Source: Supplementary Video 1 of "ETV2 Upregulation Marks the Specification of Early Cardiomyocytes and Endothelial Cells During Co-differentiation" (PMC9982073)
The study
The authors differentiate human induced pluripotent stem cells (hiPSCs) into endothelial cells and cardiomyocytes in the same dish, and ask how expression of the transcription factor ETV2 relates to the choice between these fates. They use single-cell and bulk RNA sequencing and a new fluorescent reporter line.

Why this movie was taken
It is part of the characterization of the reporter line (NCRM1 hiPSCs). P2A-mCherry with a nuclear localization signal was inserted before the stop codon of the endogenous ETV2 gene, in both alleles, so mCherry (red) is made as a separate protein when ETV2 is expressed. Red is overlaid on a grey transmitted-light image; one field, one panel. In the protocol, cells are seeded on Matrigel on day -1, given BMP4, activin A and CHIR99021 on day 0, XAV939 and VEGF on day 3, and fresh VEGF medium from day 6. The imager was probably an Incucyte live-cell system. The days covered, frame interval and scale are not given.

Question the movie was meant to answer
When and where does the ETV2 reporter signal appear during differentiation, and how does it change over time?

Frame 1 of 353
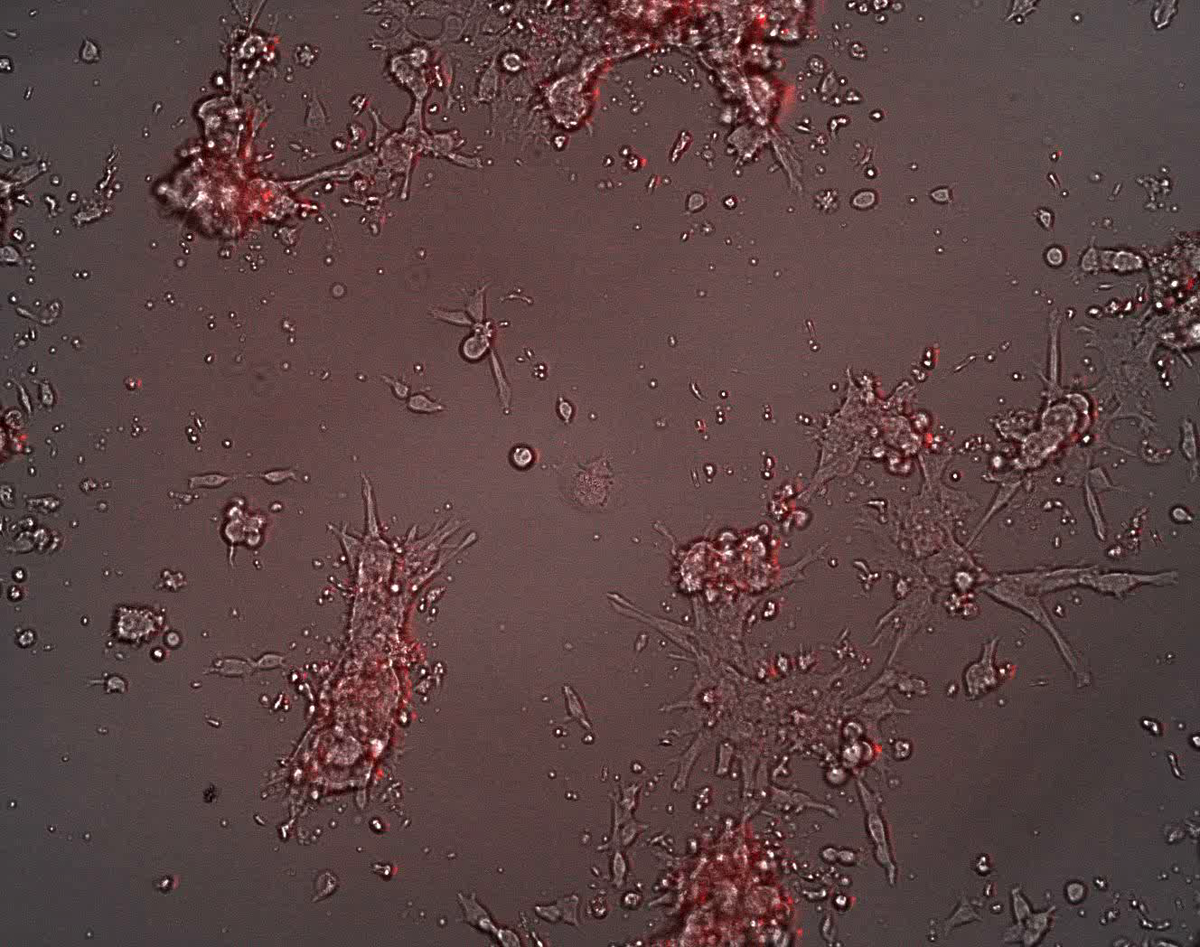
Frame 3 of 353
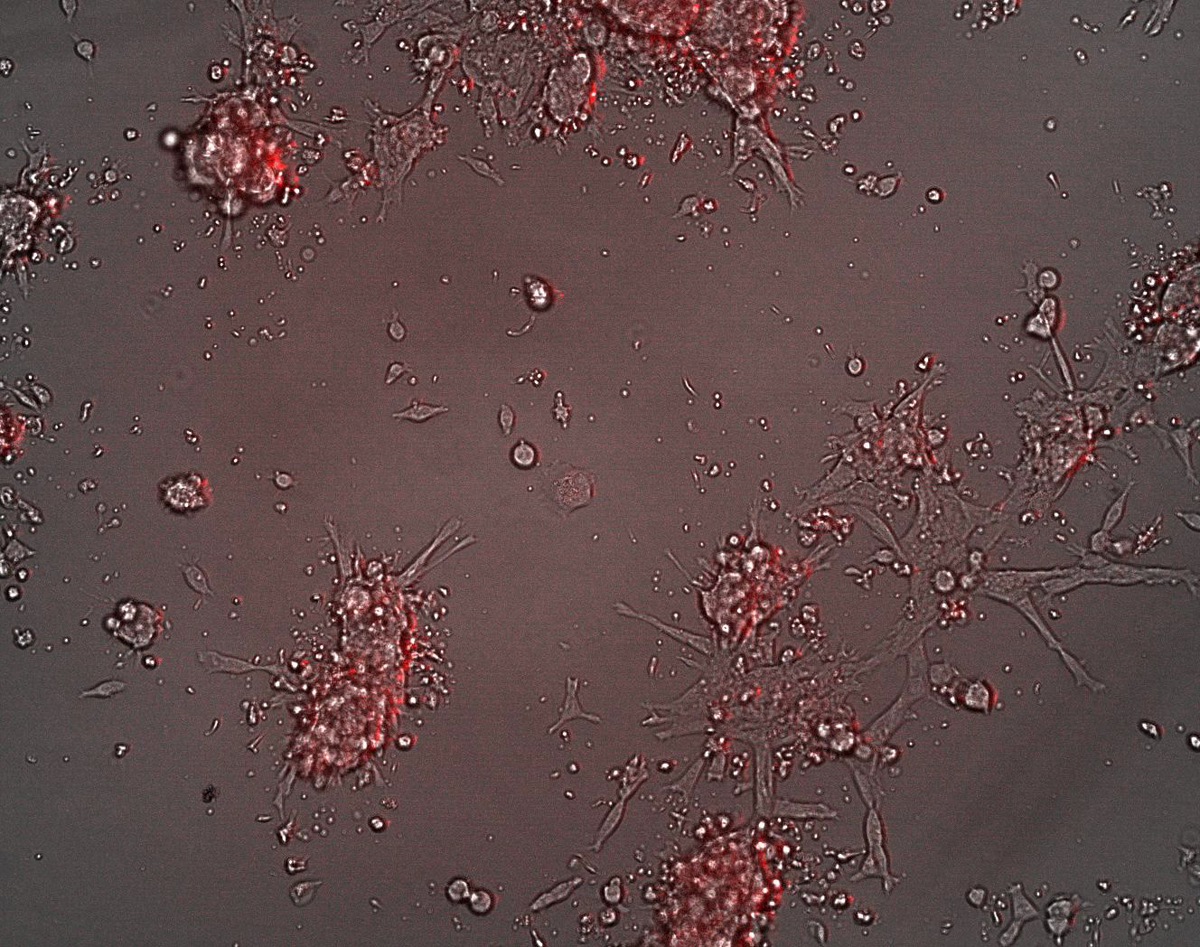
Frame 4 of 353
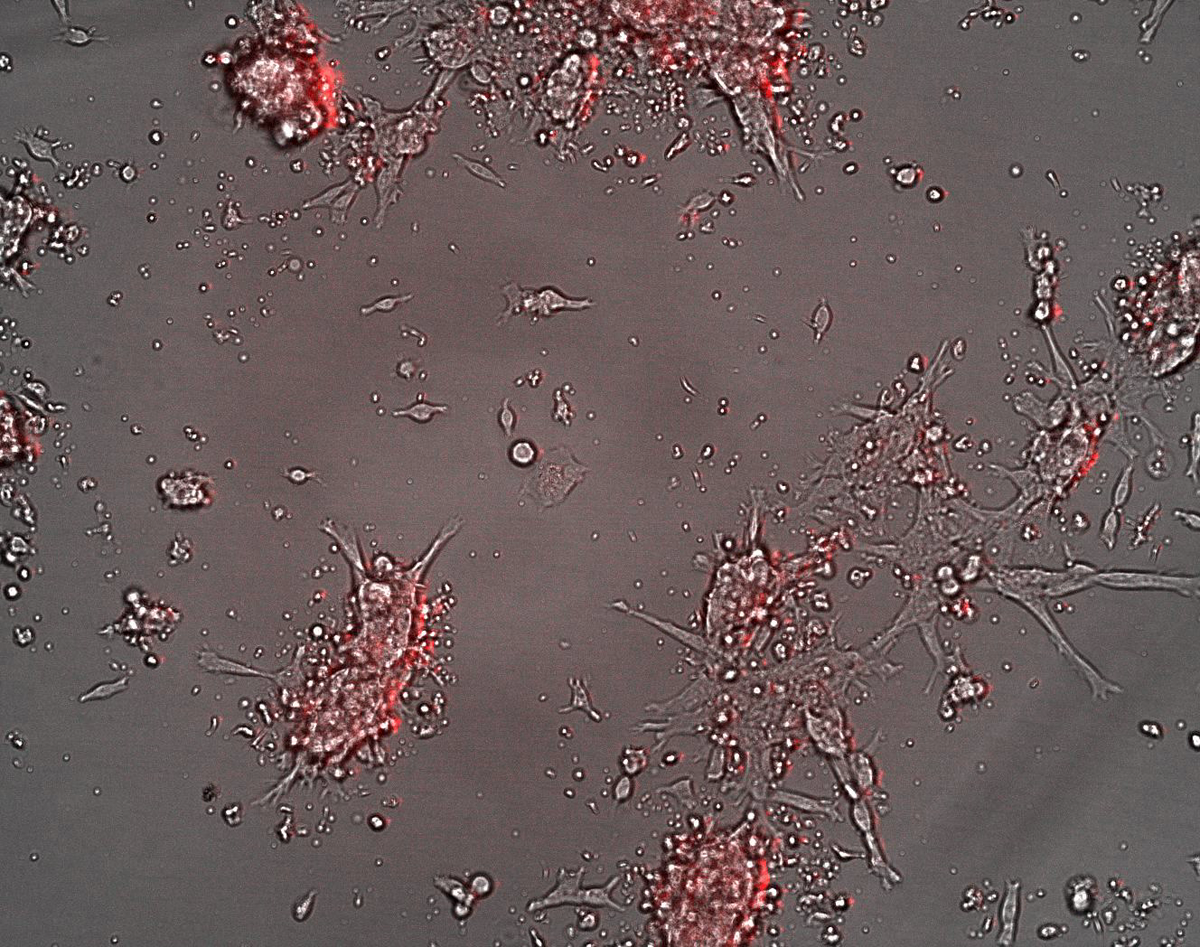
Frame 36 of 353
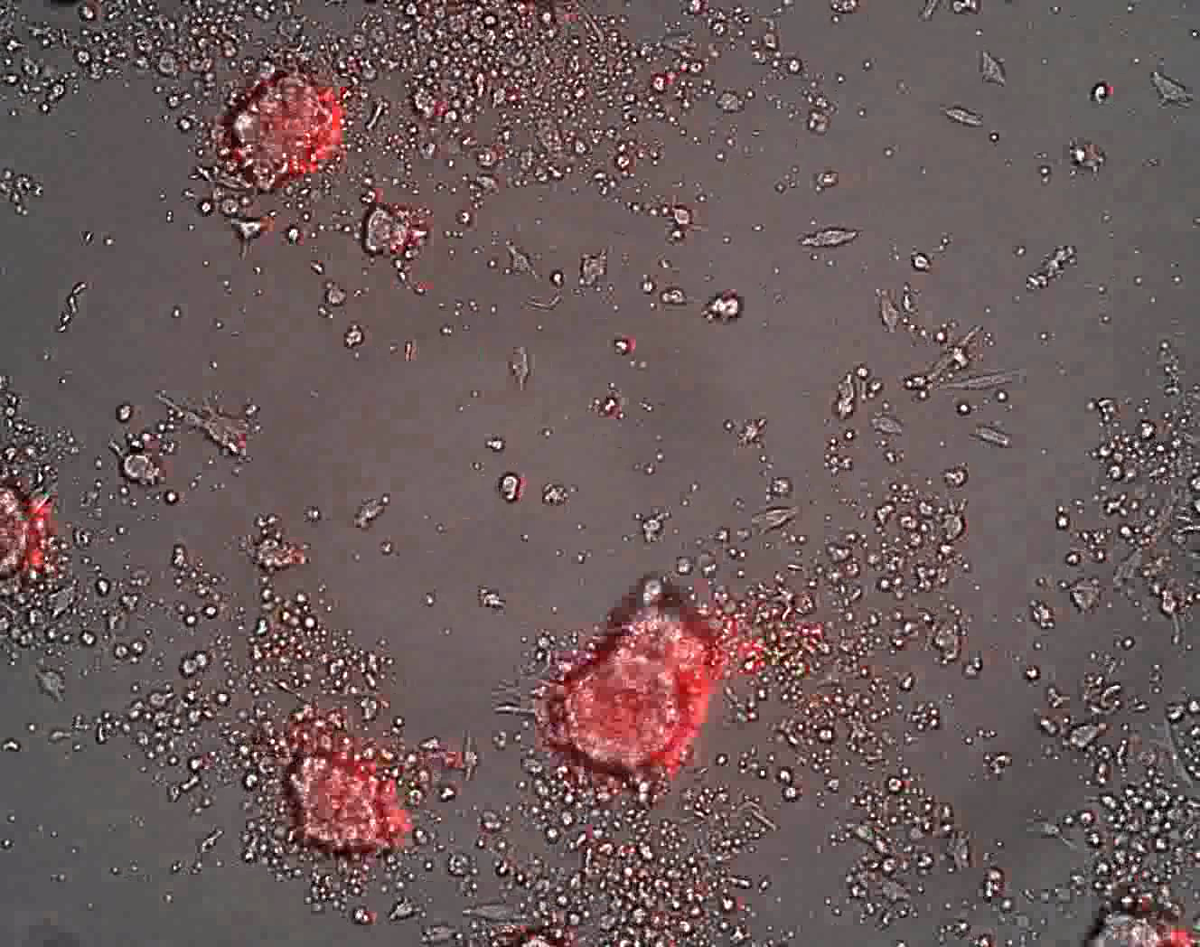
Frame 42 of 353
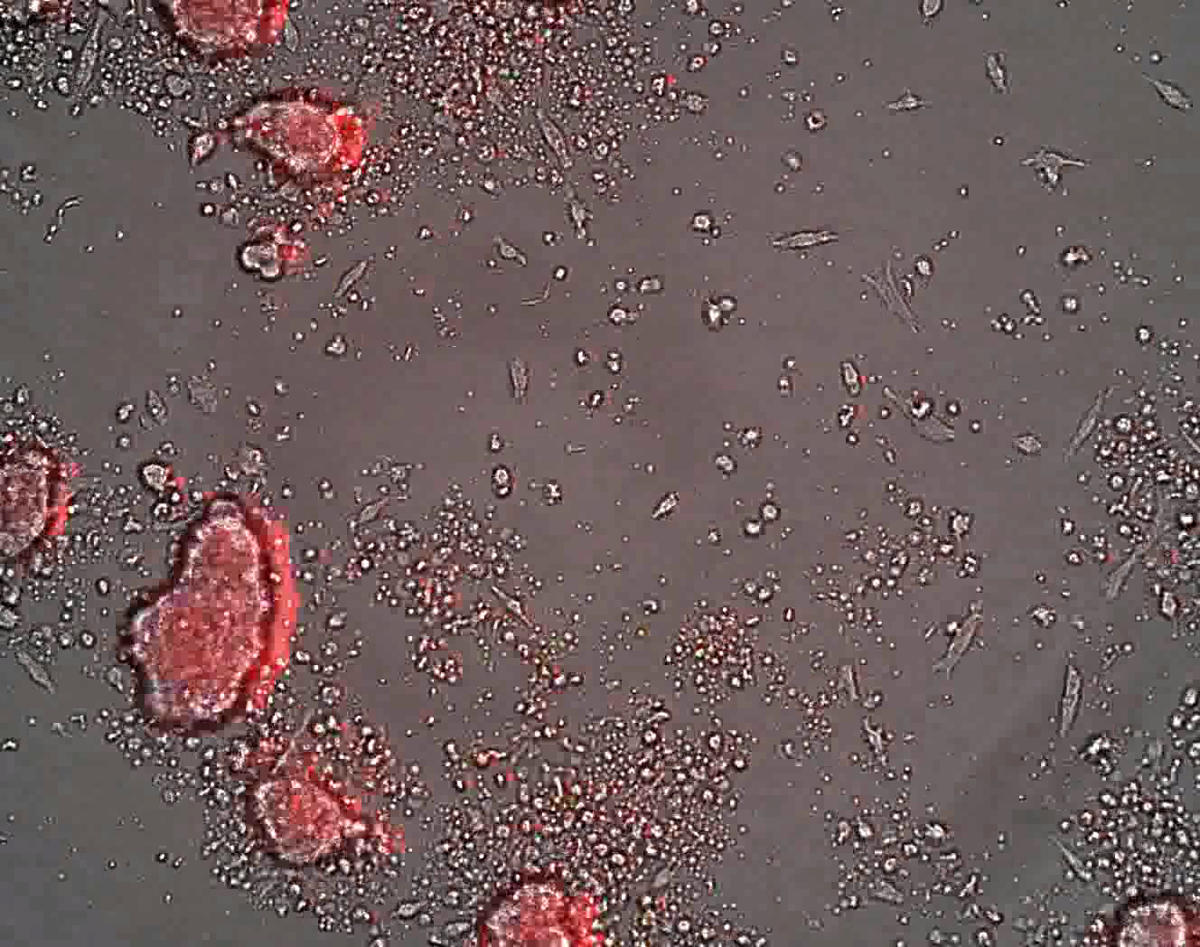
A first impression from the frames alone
Cells that pass through a compact island seem more likely to switch on ETV2 than cells that were isolated from the start. Seen: single spindle cells lie outside the islands from the first frames, and most spindles in the open area stay nearly mCherry-negative through frames 102-158. The thin cells that emerge from the flattened islands and advance from the upper sheet carry compact mCherry patches. Both groups sit flat on the same substrate in the same medium, so tissue thickness and bulk induction factors do not easily explain the contrast. Inference: time in a dense, cohesive mound may give ETV2 competence (a community effect, local BMP/Nodal/Wnt signalling, or a proper pluripotent-to-mesoderm transition), while early escapers take another path or are poorly induced. Individual spindles were not tracked throughout, so their origin is not proven.

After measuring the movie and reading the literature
Lone spindle cells lack clear red ETV2 signal
In one field, nine thin cells lying alone in open space never showed the clear red ETV2 reporter signal seen in some flat cells at the edges of dense masses, but where those cells came from, and why they differ, was not tested.

What could not be tested comes first. The claim that island passage favours ETV2 needs each cell's origin, a positive fraction per origin, and a second field. None is available: I could not trace spindles securely across frames 60-113, thin cells could not be counted reliably, and the only other movie has no reporter channel.

What is seen is narrower. At frames 113-137, nine of nine hand-marked open-field spindles (29 views) were dimmer than every one of nine views of visibly red thin cells (at most 12.7 against at least 32.5). The red views were selected for being red. Eight of the nine spindles never exceeded position-matched bare ground. The ninth, closest to the sheet and beside debris, was above it in all six views; faint reporter there is not excluded. Masking debris appeared to clear it, but the same mask also erased two of four scorable positive controls, so I discard that result.

The contrast is limited in time and exaggerated by imaging. Red background falls about fourfold toward the right edge, though mid-field spindles are also at background. From frame 143 red patches are found at the far right, where none were counted at 113-137. They could be arriving cells or late activation.

The proposed origin groups are not clean. When a cord contracts at frames 19-24, separate spindles lie in and around its former ground, and the large aggregate later shifts across the field. Non-red thin cells also lie along an island margin, their origin equally unknown. One red flat cell appearing beside an island fits the first reader's idea. Early clump red is present at frame 1 and displaced to one side of rounded clumps, so it is not safe evidence of reporter.

My inference is mixed lineage or selection: some cells never make ETV2 and are found scattered. The paper makes this unsurprising, with at most about 45% of nuclei mCherry positive and few endothelial cells from ETV2-negative cells. It cites this movie for the mCherry time course; its still images show near-confluent sheets, and Fig S2 only validates the line. I found no statement on spindles or density.

Bulk density is known to shift early mesoderm patterning (PMC5155150). What remains new is only the position of nine spindles without clear signal in one field. My limited searches of titles and abstracts found no test of local density against ETV2. The deciding experiment is raw-data tracking together with single cells versus micropatterned colonies.

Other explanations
1) Community effect / time in a mound (first reader): about 20%. For: clear red flat cells f113-137 lie at sheet or island margins, and one appears beside the lower island f82-90. Against: 0 of 9 spindles have a known origin; cord-associated spindles seem to be among open-field cells; non-red thin cells lie along the lower island margin at f111-116 and f123-145, themselves untracked and uncounted.
2) Timing: outer cells turn on later, or positive cells arrive later: about 10% as main cause. For: red patches at x>950 only from f143 on; spindle A, near the sheet, is slightly above background. Against: C shows no rise over 8 views f113-137 (0.6-4.5).
3) Detection limit: about 10% as whole cause, likely contributor. For: 4-fold fall-off, blocky colour. Against: mid-field spindles are at background while red cells at x 788-854 read 34-36 and the flat red cell at x 887 reads 32.8.
4) Other or combined causes: about 5%. Separately, early clump red may be thick-tissue signal or overlay offset: present at f1, displaced to the right of rounded clumps f22-29, little mCherry at day 3 in the paper. It cannot be used as evidence of competence; the movie's start day is unknown.

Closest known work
Nearest opened: PMC9982073 (source): same line and movie, ETV2+ and ETV2- subpopulations reported. Left as new: only where, in one field, nine negative spindles lie. Nearest for mechanism, opened in passages: PMC5155150, bulk hPSC density plus CHIR shifts primitive-streak patterning within 24 h via LEFTY1/CER1. Same: density alters mesoderm fate. Different: bulk rather than local density, cardiac readout, no ETV2, single-cell origin not tested. Abstracts only, not opened: PMC5599515 and PMC3501484 (mouse Etv2 upstream of/with Foxh1-Eomes and VEGF/Flk1); PMC13248853 (size-modulated mesoderm-endoderm in micropatterned cardioids) and PMC5807051 (micropattern fate patterning), a check.

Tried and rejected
Back-tracking by eye through f60-90 and f98-113: not secure. Whole-field registration: frame-to-frame correlations mostly 0.05-0.26, too low to support tracking. Whole-field red over time: dominated by brightness and tint steps. Red-patch counts as a per-cell rate: no denominator, and unreliable at f71, f99, f105 where the background is tinted. Debris masking to clear spindle A: rejected because it erased 2 of 4 scorable positive controls.

